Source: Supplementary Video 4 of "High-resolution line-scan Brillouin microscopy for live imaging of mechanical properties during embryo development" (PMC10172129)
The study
The authors build a line-scanning Brillouin microscope with 780 nm illumination and a built-in light-sheet fluorescence (SPIM) mode, and use it on living fruit fly, ascidian and mouse embryos. The Brillouin shift is a frequency shift of light scattered inside the sample, used as a label-free readout related to its elastic properties.

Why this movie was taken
It is a long time-lapse of one embryo of the ascidian Phallusia mammillata, starting at the late tailbud I stage. Left: SPIM fluorescence of membranes stained with the lipophilic dye FM4-64 (greyscale). Right: Brillouin shift map of the same embryo; the colour bar (BS, GHz) runs from 4.95 (dark purple) to 5.25 (pale yellow). Both panels are maximum intensity projections of a volume of about 190 x 190 x 111 µm, acquired in about 9 min. The printed clock (hh:mm) runs from 00:00 to 13:46. Scale bars 30 µm.

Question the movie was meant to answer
What happens to the embryo's shape, its membrane-dye signal and its Brillouin shift map over about 14 h of repeated imaging?

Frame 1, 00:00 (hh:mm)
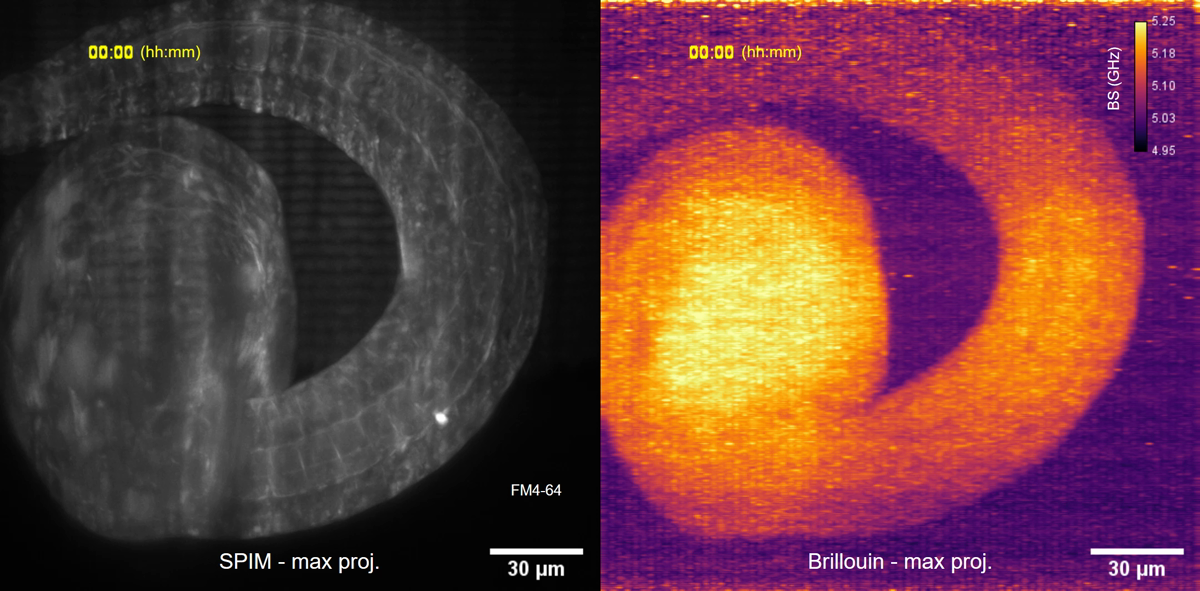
This ascidian embryo is a chordate body built from few cells: a rounded trunk holding yolk-rich endoderm, mesenchyme and the developing brain, and a tail that curls around it. In Ciona the bend is built into the tail, because polarised notochord cells bend it toward the ventral side (PMC7661463). In ascidians generally, the tail is organised around a single file of 40 notochord cells, flanked by muscle, with a nerve cord above, an endodermal strand below and epidermis outside. The notochord cells elongate and later open fluid-filled lumens, making a hydrostatic rod that straightens and stiffens the tail for swimming.

Here the tail is already long and strongly bent, sweeping around the trunk and out of the field. FM4-64 outlines its cells: lengthwise boundaries separate tissue layers, and regularly spaced cross-walls fit cells in axial rows, probably notochord or muscle. Epidermis encloses the trunk smoothly, though its deep cells are poorly resolved.

The Brillouin shift is highest in the trunk core (about 5.23 GHz), intermediate in the tail (about 5.17) and lowest in the medium (about 5.04). The core is probably endoderm, but dense yolk can raise the shift without greater stiffness, and projection keeps only the highest values. The experiment now asks whether this pattern changes as the embryo develops under repeated imaging.

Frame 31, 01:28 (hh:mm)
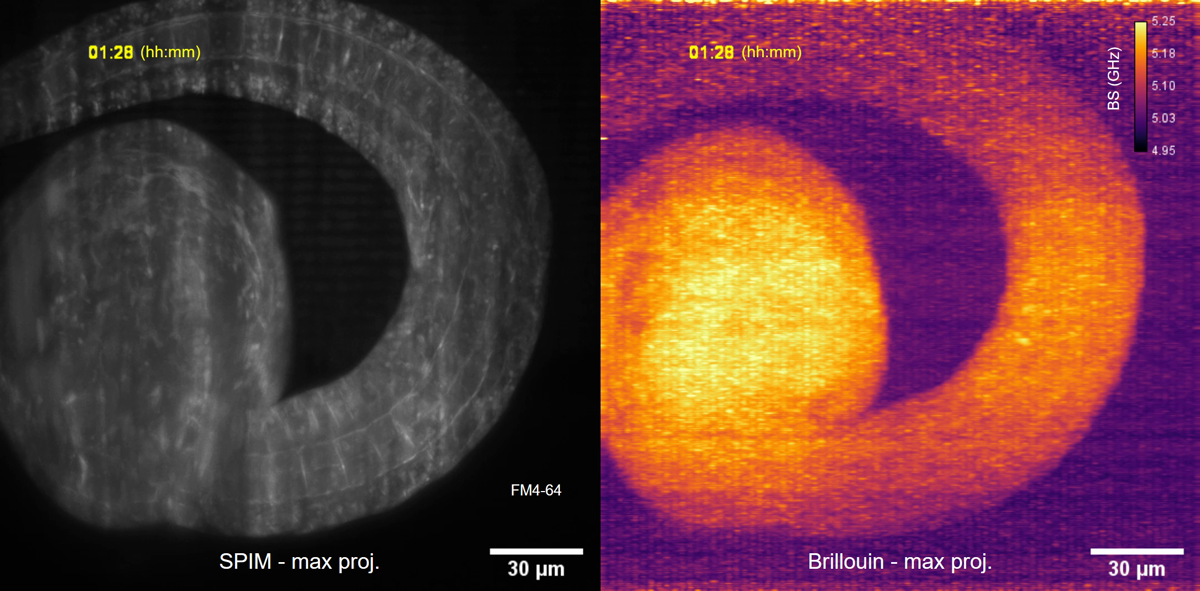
The embryo is reshaping slowly, and its broad mechanical pattern holds. The tail keeps its curl, but its concave side now follows a smoother, more open arc, and the space between it and the upper trunk has widened. The trunk tapers slightly at that end and has gained a more angular shoulder, mostly within the first hour. Continued tail elongation and trunk morphogenesis could produce this, but a small rotation or flexing of the embryo would look similar in projection.

The tail's tissue layers remain intact, with cross-walls still dividing an axial row near its base. No lumen can be identified, so this interval does not show whether the notochord has begun hollowing. FM4-64 also marks many small spots; some are probably endocytic vesicles, since cells generally internalise this dye.

The trunk core still has the highest Brillouin shift and the tail remains intermediate. About 90 minutes of imaging therefore brings no obvious mechanical change or tissue breakdown.

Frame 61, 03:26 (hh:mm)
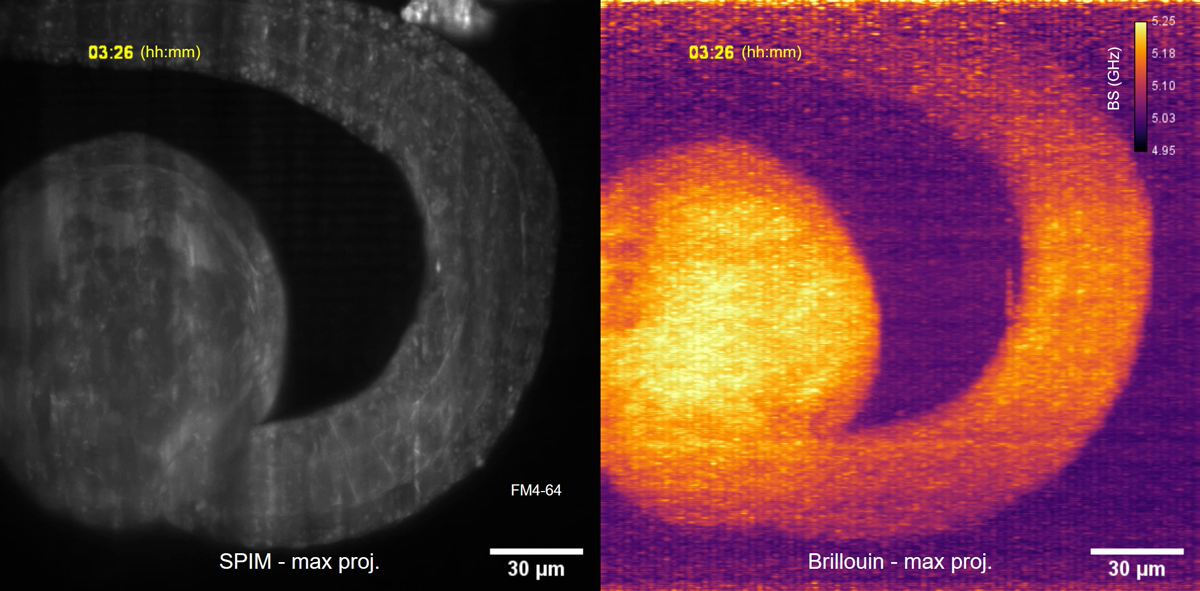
The tail is uncurling from the trunk. Its far stretch lifts away fastest between 01:28 and 02:27, by roughly 12 µm in the first half hour and 6 µm in the next, then more slowly. The top of the trunk also draws back by about 6 µm over the interval, and the cleft at the tail base reaches deeper. Continued opening in the same direction makes true straightening or elongation more likely than a one-off flex, although rotation could contribute. In a related ascidian, the curled tail starts to relax as it elongates at this stage, before the notochord begins to hollow (PMC8718802). That fits the absence of any lumen here, so elongation is a better guess than fluid pressure. The trunk loses its angular shoulder and becomes rounder.

FM4-64 cell outlines have weakened, especially the cross-walls near the tail base. Dye internalisation, bleaching or tissue turning could explain this, so it is not evidence that cells have fused or broken down. A heavily stained clump appears outside the tail by 02:57, possibly extraembryonic or shed cells.

The trunk core keeps the highest Brillouin shift and the tail stays intermediate. A lower-shift pocket at the trunk edge is now clearer, possibly the developing sensory vesicle. The faint strip beside the tail may reflect movement during acquisition.

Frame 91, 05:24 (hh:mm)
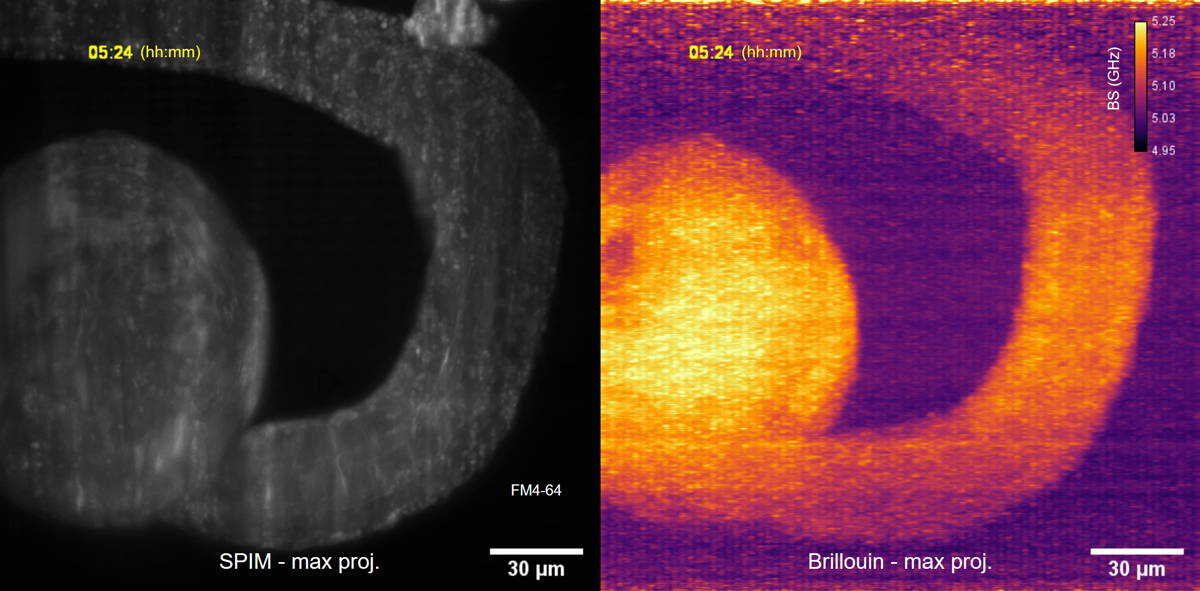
The embryo keeps opening out, now more slowly. The space between trunk and tail widens by about 11 µm, because the trunk flank draws back by roughly 6 µm and the facing side of the tail moves about 5 µm the other way. The tail's outer contour is steady near its base, but its far bend pushes out by about 5 µm. The tail no longer forms an even arc: its middle stretch is straighter, with tighter bends on either side. Continued notochord elongation and straightening could produce this. The trunk may simply have rotated or drifted out of the field, so its retreat is not proof of shrinkage.

Evenly spaced cross-walls near the tail base are distinct again in FM4-64. Their earlier fading was therefore probably due to tissue turning or focus rather than cell loss. A continuous notochord lumen still cannot be identified.

The Brillouin ranking holds, with the trunk core highest. Along the middle stretch of the tail, the axis has slipped slightly below its concave-side flank (about 5.16 against 5.18 GHz), a small difference that could still be noise or turning. The low-shift pocket has become smaller and rounder, which would fit a fluid-filled brain cavity, though rotation could also change its profile. A faint lower-shift seam now separates the core from a band near the tail base, possibly a tissue boundary.

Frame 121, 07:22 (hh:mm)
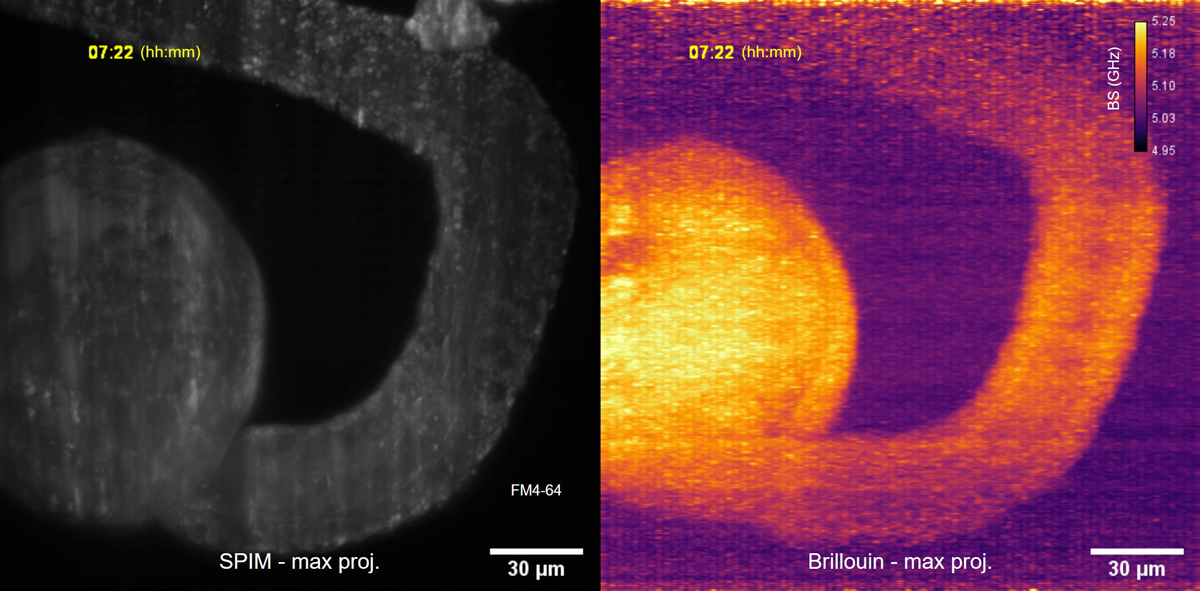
The notochord is probably beginning to hollow. The tail's middle stretch now has a lower-shift band along its axis between two higher-shift bands, plain from 06:53 and clearer at 07:22. The contrast builds gradually and comes from the axis falling, from about 5.16 GHz at 05:24 to 5.14, while the flanks stay near 5.16. The projected FM4-64 image hides any lumen, but a single optical section of the same embryo (Supplementary Video 3) shows a round pocket inside the tail, low in shift and dark in FM4-64, about 6 µm wide at 06:53 and 10 µm at 07:22. A fluid-filled notochord pocket between denser or stiffer muscle fits best. In a related ascidian, notochord vacuolation likewise begins at late tailbud II, one stage after this recording started, as the tail straightens (PMC8718802).

The same stretch moves outward by about 5 µm at its far end and straightens further, leaving a sharper bend beyond it. This suits a lengthening, stiffening axial rod, though the frames do not measure pressure.

The trunk core remains highest, with its highest-shift region somewhat broader. The round low-shift pocket at the trunk edge becomes less regular, with small high-shift spots beside it; the presumed brain cavity may be remodelling or turning.

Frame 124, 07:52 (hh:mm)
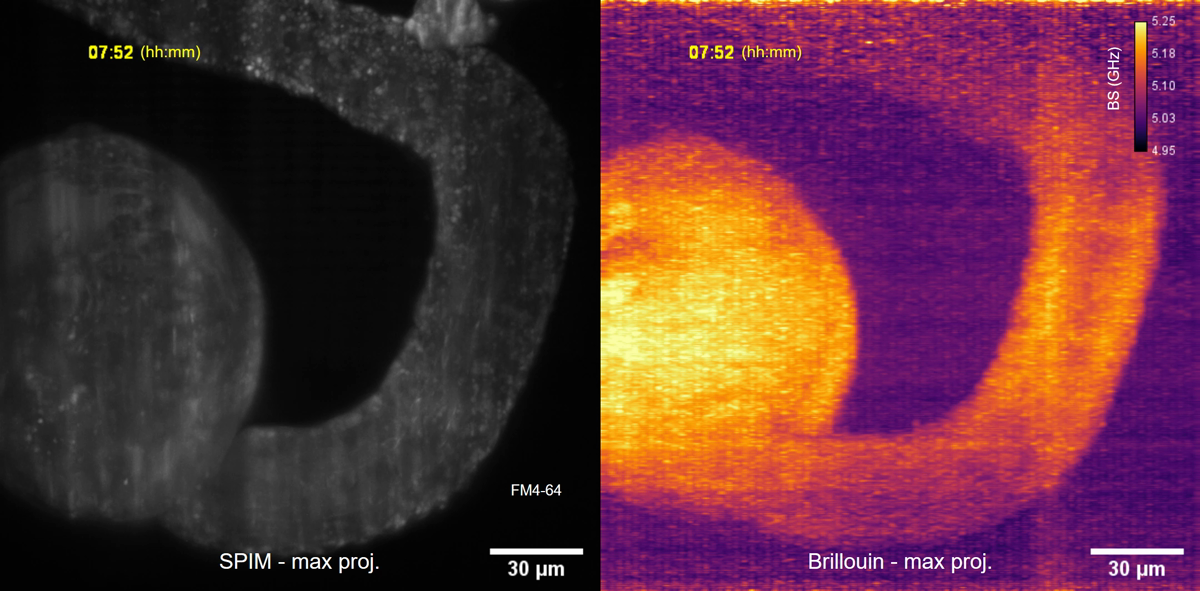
The tail's division into a lower-shift axis and higher-shift flanks has persisted, so it is unlikely to be measurement noise. The axis falls slightly again, to about 5.135 GHz, and the axial band is more continuous along the middle stretch. In a single section of the same embryo (Supplementary Video 3), the round low-shift pocket inside the tail is still there, about 8–12 µm across, as expected of an opening notochord lumen.

The apparent gain in shift on the concave-side flank is not a tissue change. It lies in a narrow set of scan lines that also raise the medium beyond the tail, and in the section the edge of the medium jumps by about 10 µm in those same lines. The sample or the scan slipped briefly, so this time point does not show muscle stiffening.

The trunk changes little. Its shoulder facing the tail flattens by only about 1 µm, and the rest of that flank stays in place. Small rearrangements of the FM4-64 pattern beneath its upper surface, and a less distinct brain pocket, fit a slight turn or continued remodelling. The core still has the highest shift and the tail's curvature barely changes.

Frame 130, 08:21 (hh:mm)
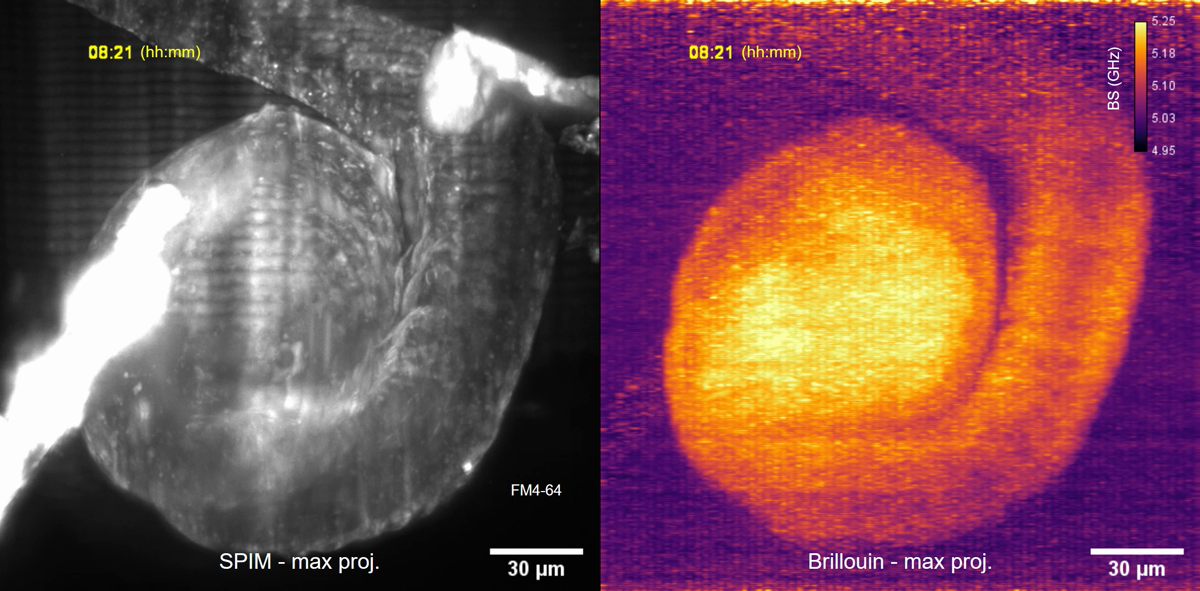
The embryo has folded back on itself within about 30 minutes, too fast for growth. The trunk shifts by 40–50 µm toward a tail that stays nearly in place, closing the wide space to a narrow slit. FM4-64 shows wrinkles along the slit, probably epidermis or early tunic buckling on the compressed concave side. With its whole rounded outline in view, the trunk's earlier retreat now looks like displacement, not shrinkage.

Fresh dye probably arrived in the same interval. FM4-64 brightens very unevenly: about 1.5-fold in the tail and four-fold or more in the medium, while surrounding debris is now saturated. A simple exposure change would scale everything alike. Disturbance while dye was added is therefore the likeliest cause of the fold. Tail muscle could contribute, since Ciona embryos make early tail flicks at late tailbud stages (PMC9880257), but no contraction is seen. The mass by the trunk has a near-medium Brillouin shift, so it is probably dye-rich debris or shed envelope, not dense tissue.

The core remains highest, ringed by a lower-shift rim, and the tail keeps its lower-shift axis. In a single section of the same embryo (Supplementary Video 3), the tail pocket is now about 12 µm across with a smaller one beside it, so the presumed notochord lumens survive the movement and keep growing.

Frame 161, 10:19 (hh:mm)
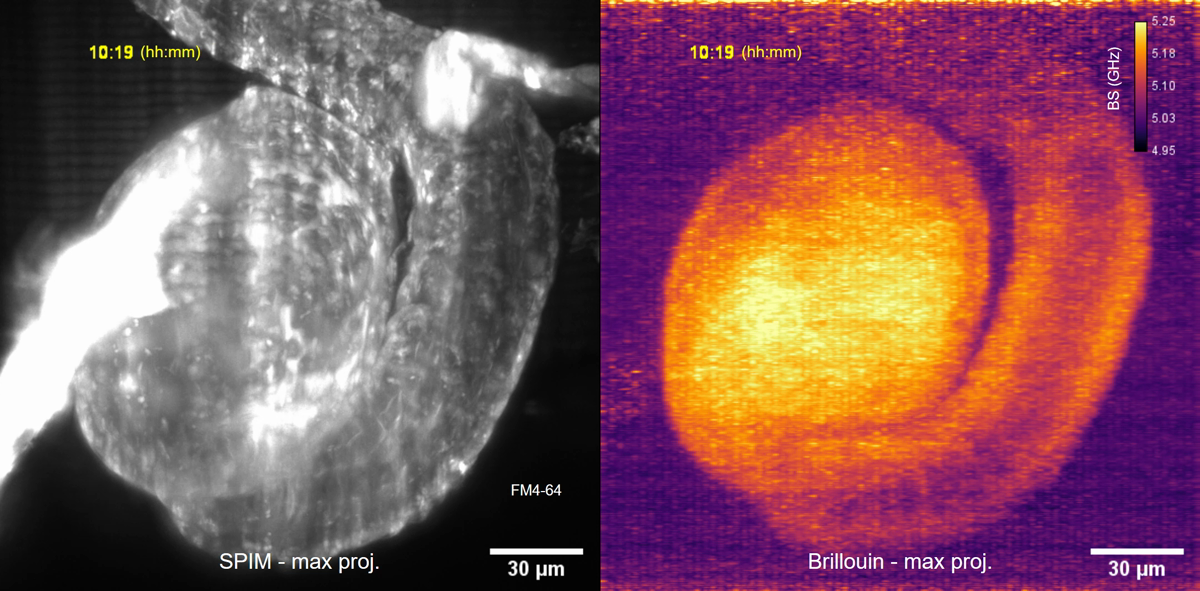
The notochord is probably inflating inside the folded tail. The lower-shift axis deepens from about 5.13 to 5.11 GHz while its flanks hold near 5.16, and it now follows the bend toward the tail base. In a single section of the same embryo (Supplementary Video 3), two low-shift pockets touch at 08:51 and form one elongated cavity, about 15–17 µm wide, from 09:50. That is what fusing notochord lumens should look like; in Ciona, notochord cells move apart along the sheath so that lumens connect (PMC7661463).

At 09:20 the tail's outline is cut partway through the Brillouin scan, but this is not a twitch. In the section, the edge of the medium jumps with the tail, by about 30 µm, while the tail in FM4-64 does not move at that time point. The sample or scan slipped, and the event says nothing about muscle.

The slit between trunk and tail slowly reopens and its wrinkled lining smooths. The section also shows a second dark, low-shift cavity opening deep in the trunk, about 13 µm across by 10:19; anterior notochord, gut or brain are all possible. The trunk core still has the highest shift. FM4-64 collects in spots and patches within the trunk while the medium dims, suggesting that tissue is taking dye up. Regular bands crossing the trunk also appear in the medium, so they are not cell walls.

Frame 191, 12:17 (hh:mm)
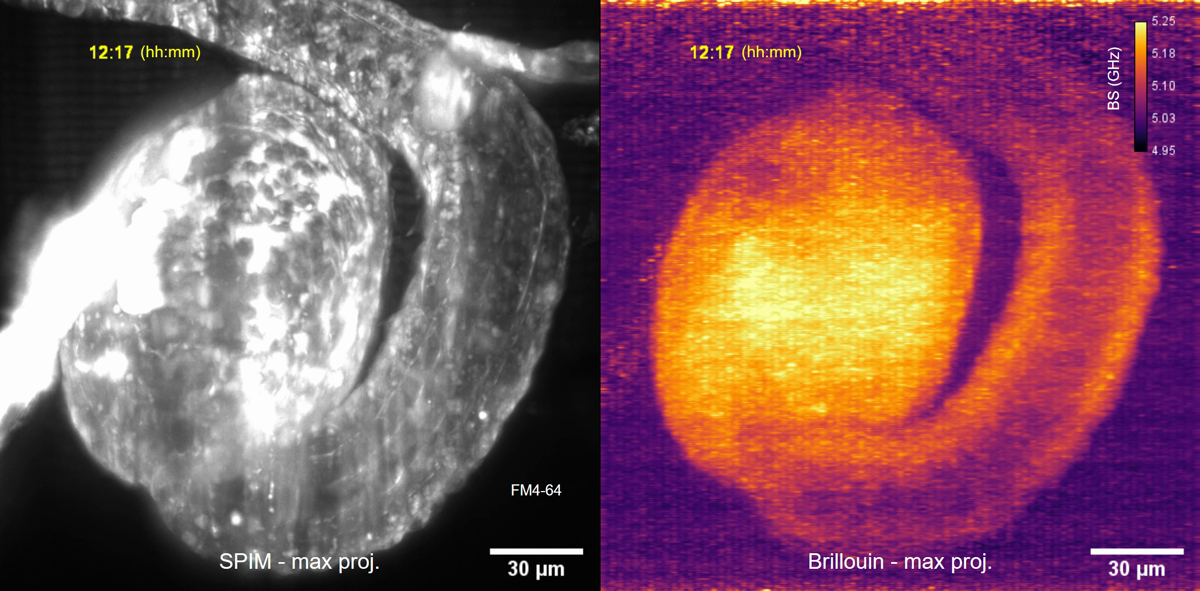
FM4-64 is filling spaces between the trunk's cells. In the projection, dye clearly surrounds a cluster of unstained, rounded profiles, roughly 5–8 µm across, from about 10:49, and by 12:17 they pack the trunk beneath its upper end, with stained patches reaching toward the tail base. A single section of the same embryo (Supplementary Video 3) places these cells inside the trunk, not on its surface, and rounded cells were already outlined there at 00:00. They are therefore more likely resident cells, perhaps mesenchyme, newly revealed by dye in interstitial fluid than cells rounding up in damage. Whether dye enters through opening cavities or a leaking epidermis cannot be told. The straight edge of the stained region is probably shadowing.

The tail's presumed notochord lumen keeps swelling: the lower-shift axis falls to about 5.10 GHz and broadens, and the cavity in the section reaches about 23 µm wide. The dark cavity deep in the trunk also grows, to nearly 20 µm.

Trunk and tail continue separating slowly: the slit roughly doubles to about 10 µm and its lining is now smooth. A shift of about 6 µm in the Brillouin map at 10:49, gone by 11:18, is another slip, because the FM4-64 image does not follow it. The trunk core stays highest.

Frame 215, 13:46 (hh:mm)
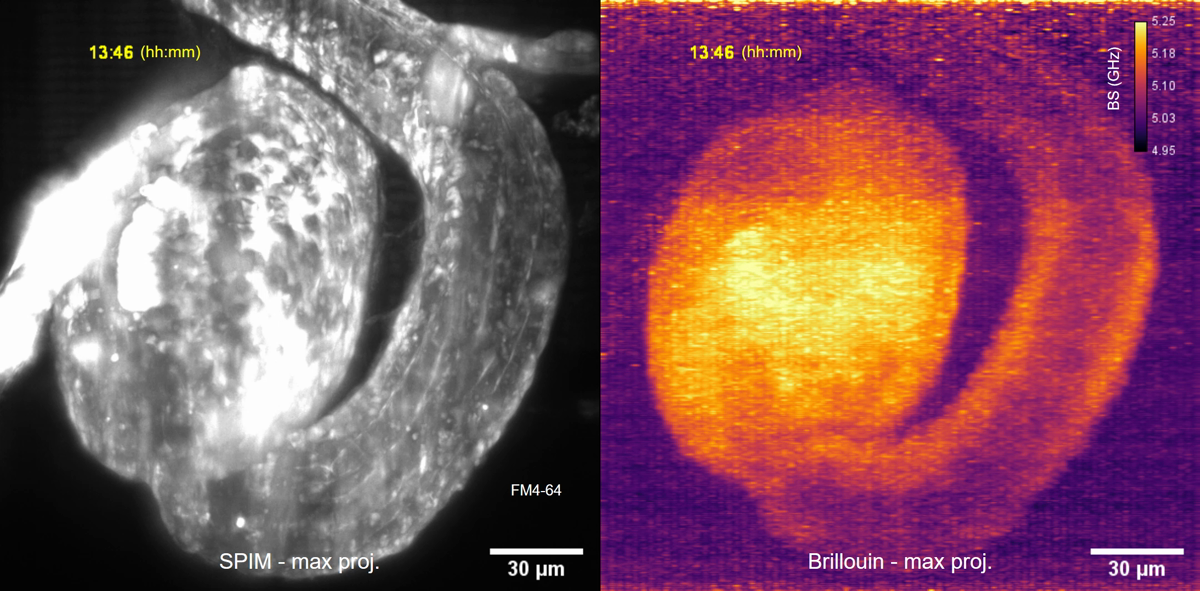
The tail's core is now fluid-like in its Brillouin shift. The axis of its middle stretch falls to about 5.09 GHz while the flanks stay near 5.14–5.15, so the layering is at its strongest. In a single section of the same embryo (Supplementary Video 3), a smooth oval cavity about 24 µm wide fills much of the tail, with a shift close to the medium's and no FM4-64 inside. An inflated notochord lumen ringed by muscle and epidermis fits well, and its growth suggests that this tissue is still working. The deep trunk cavity has also lengthened; its identity remains open.

The trunk keeps swinging away from the tail, gradually and apparently pivoting at the tail base. The slit widens from about 12 to 17 µm, reaching farther toward the trunk's free end, while the notch at the outer junction becomes more obvious. Slow elastic recovery or straightening of the tail by its inflating rod would fit.

Inside the trunk, FM4-64 spreads toward the tail base. The rounded cells stay distinct until 13:16, then look flatter and less crisp by 13:46; displacement, deterioration or slight rotation could explain this. The heavily stained elongated body separates visibly from the outer mass, so it is probably a distinct dye-filled space or adhering fragment. The Brillouin shift falls only slightly toward the trunk's free end, and the core stays highest. None of this proves that every trunk cell is healthy.

